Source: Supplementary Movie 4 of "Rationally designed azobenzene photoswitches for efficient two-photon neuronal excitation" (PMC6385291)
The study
The authors design light-switchable glutamate ligands that attach to an engineered glutamate receptor channel (GluK2-L439C, "LiGluR"). They test channel control with ordinary one-photon light and two-photon near-infrared light in cultured cells, brain slices and worms.

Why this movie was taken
It belongs to the slice tests. It shows a neuron in a cultured rat hippocampal slice, transfected with GluK2-L439C-eGFP and the calcium sensor RCaMP2 (brighter when calcium rises), and incubated with the fluorinated photoswitch MAG2P_F-slow. Receptor desensitisation was not blocked. The field is scanned with 405 nm (one-photon) or 780 nm (two-photon) light, both meant to open the channels, and 514 nm light, meant to close them. Single panel; the signal appears in false colour, dark blue through purple to yellow, presumably dim to bright (no colour key given). Methods give one image per 4 s, 1 min illumination periods and 1.5 min between them; no clock, stimulus label or scale bar is visible in the frames supplied.

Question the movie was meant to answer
Does the neuron's calcium signal change with one-photon or two-photon illumination, and if so when, where and how much?

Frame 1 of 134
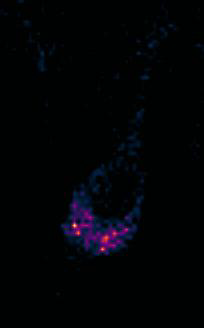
The neuron is resting or nearly so, judging by its low RCaMP2 signal: the cytoplasm at the base of the soma is moderately bright, while a large dark interior, probably the nucleus from which the sensor is largely excluded, is bounded by a thin, dim rim. A process leaving the opposite pole, probably the apical dendrite of a pyramidal cell, is barely detectable. One frame cannot give absolute calcium, because brightness also depends on sensor amount and cell thickness. The bright basal puncta are probably sensor accumulated in lysosome-like compartments, as red indicators often do, rather than calcium hot spots; whether they change will help decide.

The neuron carries LiGluR, whose introduced cysteine anchors MAG2P_F-slow beside the glutamate-binding site. Light at 405 nm, or two-photon 780 nm, should isomerise the azobenzene from trans to cis and seat its glutamate in the binding pocket. The channel would then pass cations, depolarising the membrane and raising calcium through LiGluR itself and probably voltage-gated calcium channels; 514 nm should reverse this, letting pumps and exchangers clear the calcium. With desensitisation unblocked, GluK2 normally closes within milliseconds of glutamate binding, so the experiment tests whether the remaining current can still drive a calcium rise.

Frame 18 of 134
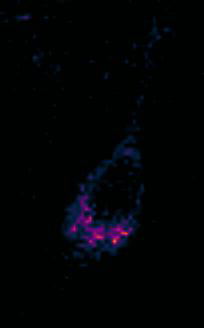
The neuron holds its calcium near the starting level, about 68 s if each movie frame is one 4 s image. RCaMP2 stays moderate in the basal cytoplasm, varying by only about 5% on the display scale, and low in the rim around the nucleus and in the presumed apical dendrite. The slightly brighter patch at the dendrite base comes and goes, so it is no sign of calcium entering there. A sustained LiGluR opening large enough to depolarise the cell should brighten soma and dendrite together over several images, and nothing like that appears.

Most likely this is the pre-stimulus baseline, with resting leak balanced by pumps and exchangers. Without a stimulus label, light that failed to drive a detectable response, for instance because the receptors desensitised, cannot be excluded.

Most basal puncta change position and brightness from image to image, so they are largely noise in a dim signal. A faint fixed pattern does survive averaging, so some stable, lysosome-like compartments or uneven cytoplasm may lie beneath the flicker.

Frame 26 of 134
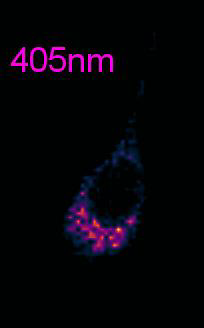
The neuron has now entered its first 405 nm period, and its calcium may be starting to rise, though only modestly and mainly in the basal cytoplasm. The label appears after 22 unlabelled images, about 88 s at 4 s each, close to the 1.5 min interval, so the earlier frames were indeed baseline.

RCaMP2 in the basal cytoplasm is dim in the first two labelled images. In the third and fourth, 8–12 s after the label appears, it is some 40% brighter on the display scale and about a quarter above the pre-light level; the dendrite base brightens faintly in the fourth. This is well outside baseline scatter, so it could be the first calcium entry as MAG2P_F-slow turns cis.

Light is not the only candidate, however. Just before the label, soma and dendrite brightened together by more than this for a single image while the faint surrounding signal did not, so the cell probably had a brief spontaneous calcium transient.

The surrounding signal vanishes exactly as the label appears, so the initial dimming probably comes from acquisition or display rather than falling calcium. Rapid desensitisation could be keeping the current small, or calcium may need longer to accumulate.

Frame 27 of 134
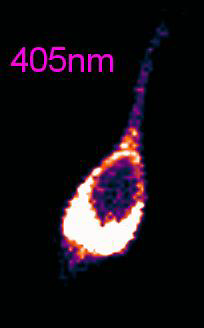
The neuron's calcium now surges throughout the cell between two consecutive images, about 4 s, in the fifth image carrying the 405 nm label. RCaMP2 in the basal cytoplasm goes past the top of the display scale, so the peak there cannot be read. The perinuclear rim and apical dendrite brighten too, and a short process appears at the base. The dendrite's weaker signal need not mean less calcium, since a thin process holds less sensor. The faint rise over the nucleus could be calcium entering it or out-of-focus cytoplasm.

A small basal rise over the two images before, then an abrupt cell-wide jump about 16 s after the label appeared, suggests a threshold: LiGluR current probably builds until it depolarises the membrane enough to recruit voltage-gated calcium channels and perhaps spiking. If so, desensitisation leaves enough current.

In related red indicators blue light can raise fluorescence without any calcium change (PMC13167472), but such a direct effect should have begun with the label and would not jump after 16 s. A coincidental spontaneous or network-driven burst needs repeats to exclude.

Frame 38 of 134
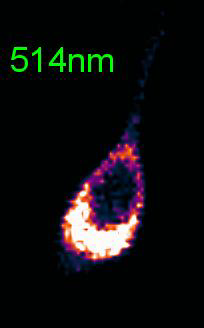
The neuron holds its calcium high for most of the 405 nm period, but starts losing it before 514 nm begins. RCaMP2 stays largely off-scale in the basal cytoplasm through all eleven remaining 405 nm images, about 44 s. The dendrite base also goes partly off-scale within one image and stays so for some 30 s, while the unsaturated dendrite shaft and nuclear area hold a plateau. A single spontaneous burst would probably have decayed by then, so sustained entry is likelier: cis-MAG2P_F-slow keeps some LiGluR current flowing despite desensitisation, perhaps with voltage-gated calcium channels adding to it.

The decline comes first under 405 nm. In the last two or three of those images the dendrite shaft and dendrite base lose about half their display brightness, the perinuclear rim and nuclear area dim with them, and the basal off-scale area begins to thin. LiGluR desensitisation, calcium-channel inactivation or faster extrusion could cause this.

The first 514 nm image continues the fall without an obvious change of pace. Trans-isomerisation pulling glutamate from the pocket may help, but here it acts, at most, on a recovery already under way. The basal cytoplasm remains partly off-scale, so recovery is incomplete.

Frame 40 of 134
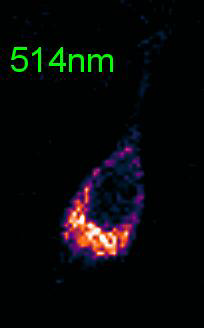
The neuron keeps clearing calcium under 514 nm, continuing the decline that began in the last 405 nm images. Over about 8 s, RCaMP2 in the basal cytoplasm drops from an off-scale crescent to scattered off-scale patches, while the perinuclear rim and dendrite base fade towards their resting level. The basal signal stays highest, but more sensor or a thicker cytoplasm there could explain that without slower clearance.

A purely optical effect of changing the light should be a single step, so this image-by-image decline points to falling calcium. Faint signal around the cell reappears even as the soma dims, so a general darkening of the display is also unlikely. The related indicator R-CaMP1.07 follows single-spike transients with a decay of about 0.9 s (PMC3393713), so the pace here probably reflects pumps and exchangers removing the load once entry has fallen. Trans-MAG2P_F-slow letting LiGluR close fits, but the decline was already under way under 405 nm, so this decay does not show that 514 nm accelerated it.

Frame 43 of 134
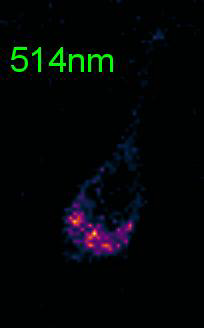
The neuron has now cleared most of its calcium load, about 20 s into the 514 nm period. RCaMP2 in the basal cytoplasm loses its remaining off-scale patches over the first 8 s or so and then falls less steeply, ending moderately bright with a few stronger spots, close to its resting look. This slowing is what extrusion should give: pumps and exchangers remove less as calcium drops, provided little new calcium enters, so LiGluR is probably mostly closed.

The rim and dendrite base are near baseline within one or two images, while the basal region is still dimming. This lag need not mean slower local clearance, since the basal signal started off-scale and the weak rim soon reaches the display floor. The basal-bright pattern seen at rest has also returned, favouring more sensor or thicker cytoplasm there.

Recovery argues against lasting calcium overload from photodamage. Repeating the rise and fall would test whether light controls both.

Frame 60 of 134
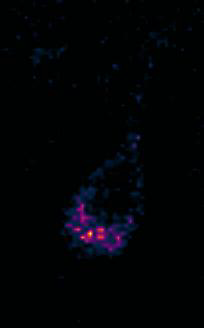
The neuron finishes clearing its calcium and then stays at rest, even after the 514 nm label disappears. RCaMP2 in the basal cytoplasm dims slightly more over the next 30 s or so of 514 nm light and then levels off at its pre-stimulus brightness. The perinuclear rim and dendrite base stay near the display floor, and the bright basal spots change from image to image without a trend.

Nothing rebounds in the roughly 30 s since the label went, so the low signal was not just an optical effect of the 514 nm light. LiGluR apparently no longer needs that light to stay closed, as expected if most MAG2P_F-slow is back in its stable trans form. A close relative with the same kind of azobenzene relaxes in the dark with a lifetime of about 98 min (PMC13047687), so heat alone would not have reset the switch this quickly. The sensor's own excitation, given as 488 nm, also lies within the 460–540 nm band that returns related MAG switches to trans (PMC4735401) and may help. Without a post-405 nm control lacking 514 nm, desensitisation could still have ended the response. The cell now offers a clean baseline for the next stimulus.

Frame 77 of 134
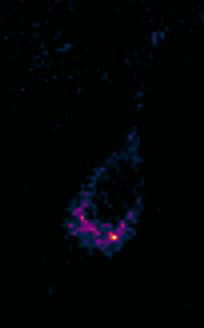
The neuron stays at rest for about another 68 s, at 4 s per image, with no stimulus label showing. RCaMP2 remains moderate in the basal cytoplasm and near the display floor in the perinuclear rim and dendrite base. The strongest basal spots, including the bright one now, appear in different places from image to image, so they are flicker in a dim signal rather than local calcium release.

Together with the earlier unlabelled images, this makes roughly 100 s without a rebound or a spontaneous surge like the one under 405 nm. A coincidental burst therefore becomes a less likely explanation for that rise, though one response cannot exclude it. The stable low signal also fits LiGluR staying closed, probably with MAG2P_F-slow mostly trans, while resting leak and extrusion balance. It does not show whether the receptors have recovered from desensitisation; the next opening stimulus, which should be near, will test that.

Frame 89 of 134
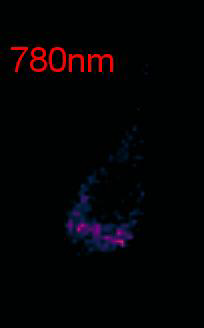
The neuron has entered its two-photon period, and 780 nm light has not yet raised its calcium. RCaMP2 stays moderate in the basal cytoplasm and near the display floor in the perinuclear rim and dendrite base, about 24 s or slightly more after the label appears. Under 405 nm, the cell-wide surge had already come by about 16 s.

The likeliest reason is that too little MAG2P_F-slow has turned cis. Two-photon absorption is inefficient and confined to a thin focal slice, so only receptors on the membrane in that slice are driven, while 405 nm reaches the membrane above and below as well. If LiGluR channels open gradually, desensitisation could also keep their summed current below the presumed threshold. A slower build-up may still come.

The cell and faint surrounding signal dim at this onset too, as they did with 405 nm, which strengthens an acquisition or display change as the cause rather than falling calcium.

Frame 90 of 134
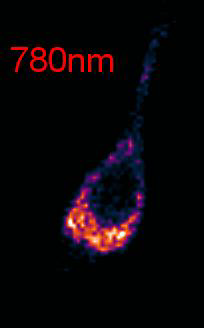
The neuron's calcium now jumps under 780 nm too, within one 4 s image and about 28 s after the label appeared. RCaMP2 brightens together in the basal cytoplasm, perinuclear rim and dendrite base, and the distal apical dendrite becomes visible.

This is much smaller than the first image of the 405 nm surge, with only scattered basal spots off-scale instead of a solid crescent. One image cannot tell whether it begins a sustained response or is a brief event, such as a short spike burst. The involvement of soma and dendrite together suggests a change in membrane potential across the cell rather than calcium entry confined to the focal slice.

A quiet delay before it would fit LiGluR current building slowly as cis-MAG2P_F-slow accumulates, with enough receptors still available after the first stimulus. The single brighter image before the 405 nm label, though weaker, shows that this cell can also fire a brief transient without an opening stimulus, so light need not be the cause. Direct two-photon excitation of RCaMP2 should not be delayed, but infrared heating remains possible.

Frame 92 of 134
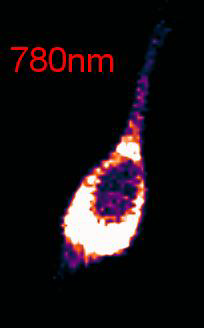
The neuron now makes its full two-photon response: its calcium jumps within one 4 s image, about 36 s after the 780 nm label appeared. RCaMP2 goes off-scale across the basal cytoplasm and over half the dendrite base, while the perinuclear rim, nuclear area, apical dendrite and short basal process brighten too.

The jump at 28 s was a brief forerunner, because most of it had gone one image later. That was probably a short burst of spikes from a cell close to threshold, its small calcium load quickly cleared, although a spontaneous event is possible.

A brief event followed by an all-over surge fits LiGluR current building until depolarisation recruits voltage-gated calcium channels throughout the cell. The delay is more than twice that under 405 nm, as slower cis-MAG2P_F-slow accumulation would predict. Saturation hides any difference in basal peak, and network input or infrared damage remains possible until duration and recovery are seen.

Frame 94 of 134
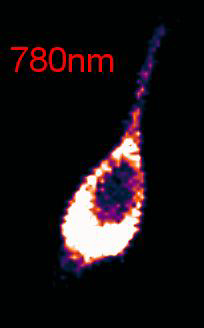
The neuron sustains its two-photon calcium rise for the next 8 s, unlike the forerunner, which had largely faded within one image. RCaMP2 stays off-scale throughout the basal cytoplasm and over about half of the dendrite base. The perinuclear rim and apical dendrite hold their level within image-to-image scatter, and the short basal process brightens.

This persistence suggests that continued calcium entry balances extrusion: cis-MAG2P_F-slow probably keeps enough LiGluR current flowing, despite desensitisation, to hold the membrane depolarised, perhaps with voltage-gated calcium channels active. Repeated spiking, a short plateau or network input could look the same at one image per 4 s.

The nuclear area dims by roughly a quarter on the display scale after the first image of the surge, while the unsaturated dendrite does not. If its signal is partly out-of-focus cytoplasm, a small focus shift would explain this; it is not a cell-wide clearance.

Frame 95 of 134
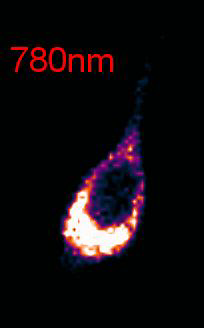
The neuron starts losing calcium within one 4 s image while the 780 nm label is still on, so this fall does not need 514 nm light. RCaMP2 drops out of the off-scale range at the dendrite base, the distal apical dendrite almost disappears, and the perinuclear rim and nuclear area dim together. The basal cytoplasm stays off-scale, but in a thinner, patchier crescent.

Calcium entry has probably fallen below extrusion: LiGluR current, already limited by desensitisation, may no longer hold the membrane above the presumed threshold, so voltage-gated calcium channels close or inactivate. The step in all regions together suggests a drop in depolarisation across the cell, though a small focus shift could contribute.

The strong phase has lasted three images, about 12 s, against eleven images, about 44 s, of largely off-scale basal signal under 405 nm. A spike burst or short plateau now fits better than entry lasting as long as the light, unless the signal rises again before 514 nm.

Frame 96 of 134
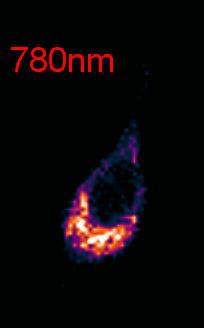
The neuron is clearing its calcium quickly while 780 nm light is still on, so the two-photon response is ending by itself. Within one 4 s image, RCaMP2 in the basal cytoplasm falls from a nearly solid off-scale crescent to scattered off-scale patches, while the perinuclear rim, nuclear area and dendrite base drop almost to rest.

A fall this fast, following the previous step down, suggests that calcium entry has largely stopped and pumps and exchangers are removing the load. LiGluR desensitisation could have let the membrane repolarise, helped by calcium-activated potassium channels or inactivation of voltage-gated calcium channels. Some LiGluR current may persist below threshold.

The same change under 514 nm took about 8 s, so the cell can clear calcium at least as fast without that light. This weakens the case that 514 nm sped up the first recovery, though the loads may have differed. The rapid clearance also argues against calcium overload from infrared damage.

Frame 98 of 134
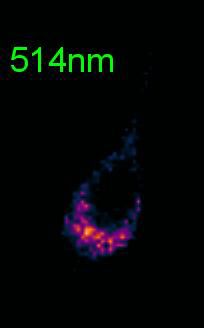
The neuron has already cleared most of its two-photon calcium load before 514 nm light begins, so closing light did not start this recovery. In the last 780 nm image, RCaMP2 in the basal cytoplasm loses its off-scale patches while remaining bright, and the nuclear area goes nearly dark. In the first 514 nm image, the basal region dims to moderate brightness with a few stronger spots, still about twice its level before the response, and the perinuclear rim and dendrite base approach the display floor.

The decline over successive images fits pumps and exchangers finishing the job after calcium entry fell, probably because LiGluR desensitised or voltage-gated calcium channels stopped contributing. The step into 514 nm is no steeper than the one before it, so nothing here shows LiGluR closing faster as MAG2P_F-slow returns to trans. From equal basal brightness, this decay under 780 nm also runs much like the earlier one under 514 nm. Light at 514 nm may still reset cis photoswitch whose receptors were already desensitised, which calcium alone would not reveal.

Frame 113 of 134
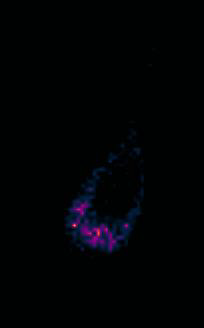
The neuron completes its recovery from the two-photon response and returns to rest. RCaMP2 in the basal cytoplasm falls quickly at first, then keeps dimming slowly until about 40 s into the 514 nm light and levels off, while the perinuclear rim and dendrite base stay near the display floor.

A similar slow tail followed the longer 405 nm response. It is what pumps and exchangers should give as calcium nears rest and their rate falls, perhaps with mitochondria handing back calcium they took up.

The final basal level matches that of the quiet 780 nm images before the forerunner, but is about a fifth dimmer than the previous unlabelled baseline on the display scale. The drop came in one step with the 780 nm label, together with loss of the faint surrounding signal, so it more likely reflects acquisition or display than bleaching or lower resting calcium.

The 514 nm label has just gone without an immediate rebound, although one image cannot show that LiGluR stays closed. Full recovery makes lasting calcium overload from 780 nm light unlikely, but does not separate photoswitch reset from desensitisation.

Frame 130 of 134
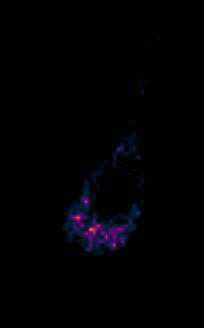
The neuron stays at rest for most of another 68 s after the 514 nm label disappears, with no rebound. RCaMP2 remains moderate in the basal cytoplasm and near the display floor in the perinuclear rim and dendrite base until one image near the end of this stretch. There, basal cytoplasm, rim and apical dendrite brighten together, by about a third at the base, and then fall back.

This resembles, on a smaller scale, the single brighter image before the 405 nm label and is probably a brief spontaneous calcium transient. The cell shows no delayed calcium overload. LiGluR is probably mostly closed, although a small subthreshold current or desensitised receptors still holding cis-MAG2P_F-slow would look the same and could make the cell slightly more excitable.

More than four and a half minutes of unlabelled images now contain only small, one-image transients and no sustained surge, whereas each opening stimulus was followed by one. This favours light-driven activation over coincidence, but with one trial each it is not proof. The later, shorter 780 nm response could reflect weaker two-photon switching; because it came second, lingering desensitisation or loss of responsive receptors could also have contributed.

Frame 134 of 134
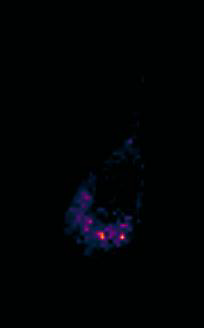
The neuron ends the movie at rest, after one more small calcium transient. RCaMP2 in the basal cytoplasm rises by up to half over two images, with the perinuclear rim and faintly the dendrite, and then settles back. This is clearly above image-to-image flicker but far below either light response, and no opening light is on. It probably reflects spontaneous spiking or network input; residual cis-MAG2P_F-slow keeping some current flowing is a less certain alternative.

Over the whole movie, calcium rises strongly once during each opening stimulus, throughout the soma and into the dendrite. At 405 nm the surge comes after about 16 s and lasts until nearly the end of the light, with the dendrite already falling before 514 nm. At 780 nm it comes after about 36 s and is brief. LiGluR can therefore probably drive the cell with desensitisation unblocked, perhaps helped by voltage-gated calcium channels.

Off-scale basal signal prevents comparing peaks. Closure by 514 nm remains unproven, since both responses were fading before that light came on, and one trial per wavelength leaves order effects open.

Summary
The neuron carries LiGluR with tethered MAG2P_F-slow. Opening light should turn the photoswitch cis and seat its glutamate, so that cation entry depolarises the cell. RCaMP2 reports the resulting calcium, which may enter through LiGluR itself, which passes calcium (PMC3604637), and through voltage-gated channels; the movie cannot tell them apart.

At 4 s per image, calcium stays low for 88 s apart from one brief transient. After a small basal rise at 8–12 s, it surges through soma and dendrite about 16 s into 405 nm light (about 104 s). The basal cytoplasm stays largely off-scale for some 44 s, but the dendrite, rim and nuclear area have already lost much of their signal in the last two or three 405 nm images. Under 514 nm, from about 148 s, the neuron clears most of the rest within 20 s, then stays at rest.

Under 780 nm, from about 328 s, a one-image forerunner at 28 s precedes the full surge at 36 s (about 364 s). The strong phase lasts about 12 s and largely clears before 514 nm returns at about 388 s. Pumps and exchangers probably finish the recovery. Calcium then remains low to the end, about 532 s, except for two small transients in the last 25 s.

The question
Yes: calcium rises strongly once during each opening stimulus, in basal cytoplasm, perinuclear rim and dendrite (frames 27–37 at 405 nm; 92–96 at 780 nm, after the forerunner in frame 90). The two-photon response is later and shorter. Unlabelled periods show only small transients of one or two images (frames 22, 129, 131–132).

The movie answers when and where clearly, but how much only partly, because the basal signal saturates. Causation is likely rather than proven: there is one trial per wavelength, in fixed order, without a photoswitch-free control. In the companion neuron carrying first-generation MAG (Supplementary Movie 3), the same sequence gives a response at 405 nm but none at 780 nm, so 780 nm does not raise the sensor signal in every cell, although that cell also differs in expression and position.

Closure by 514 nm is not demonstrated. Calcium falls under 405 nm in frames 36–37 and under 780 nm in frames 95–97, and from equal basal brightness the decay under 780 nm runs much like that under 514 nm. A step down in resting brightness at each opening label coincides with loss of the faint surrounding signal, so it is probably an acquisition or display change.

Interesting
First, both surges follow a delay, with a small basal rise before one and a brief forerunner before the other. LiGluR current may build until the cell reaches spike threshold. My confidence is only moderate, because this cell also makes small transients without opening light and the companion neuron responds in its first 405 nm image, so the delay is not a fixed property of the light. Whole-cell recording during imaging, with and without tetrodotoxin, calcium-channel blockers and synaptic blockers, would test it.

Second, both responses start to fail under continuing opening light, much sooner at 780 nm. LiGluR desensitisation, calcium-channel inactivation or potassium currents could end them. A later paper notes that two-photon responses with this photoswitch are transient in neurons but steadier in cell lines, for unknown reasons (PMC13047687). Imaging light, given as 488 nm, might also push the switch back to trans between scans. Reversing the wavelength order, blocking desensitisation with concanavalin A, imaging at a longer wavelength and recording the current would separate these.

Third, RCaMP2 signal over the nucleus rises during both surges and falls afterwards. Calcium may reach the nucleus, where it could influence transcription, but my confidence is low because out-of-focus cytoplasm could produce the same signal. A nuclear-targeted indicator with optical sectioning would decide, followed by staining for phosphorylated CREB.

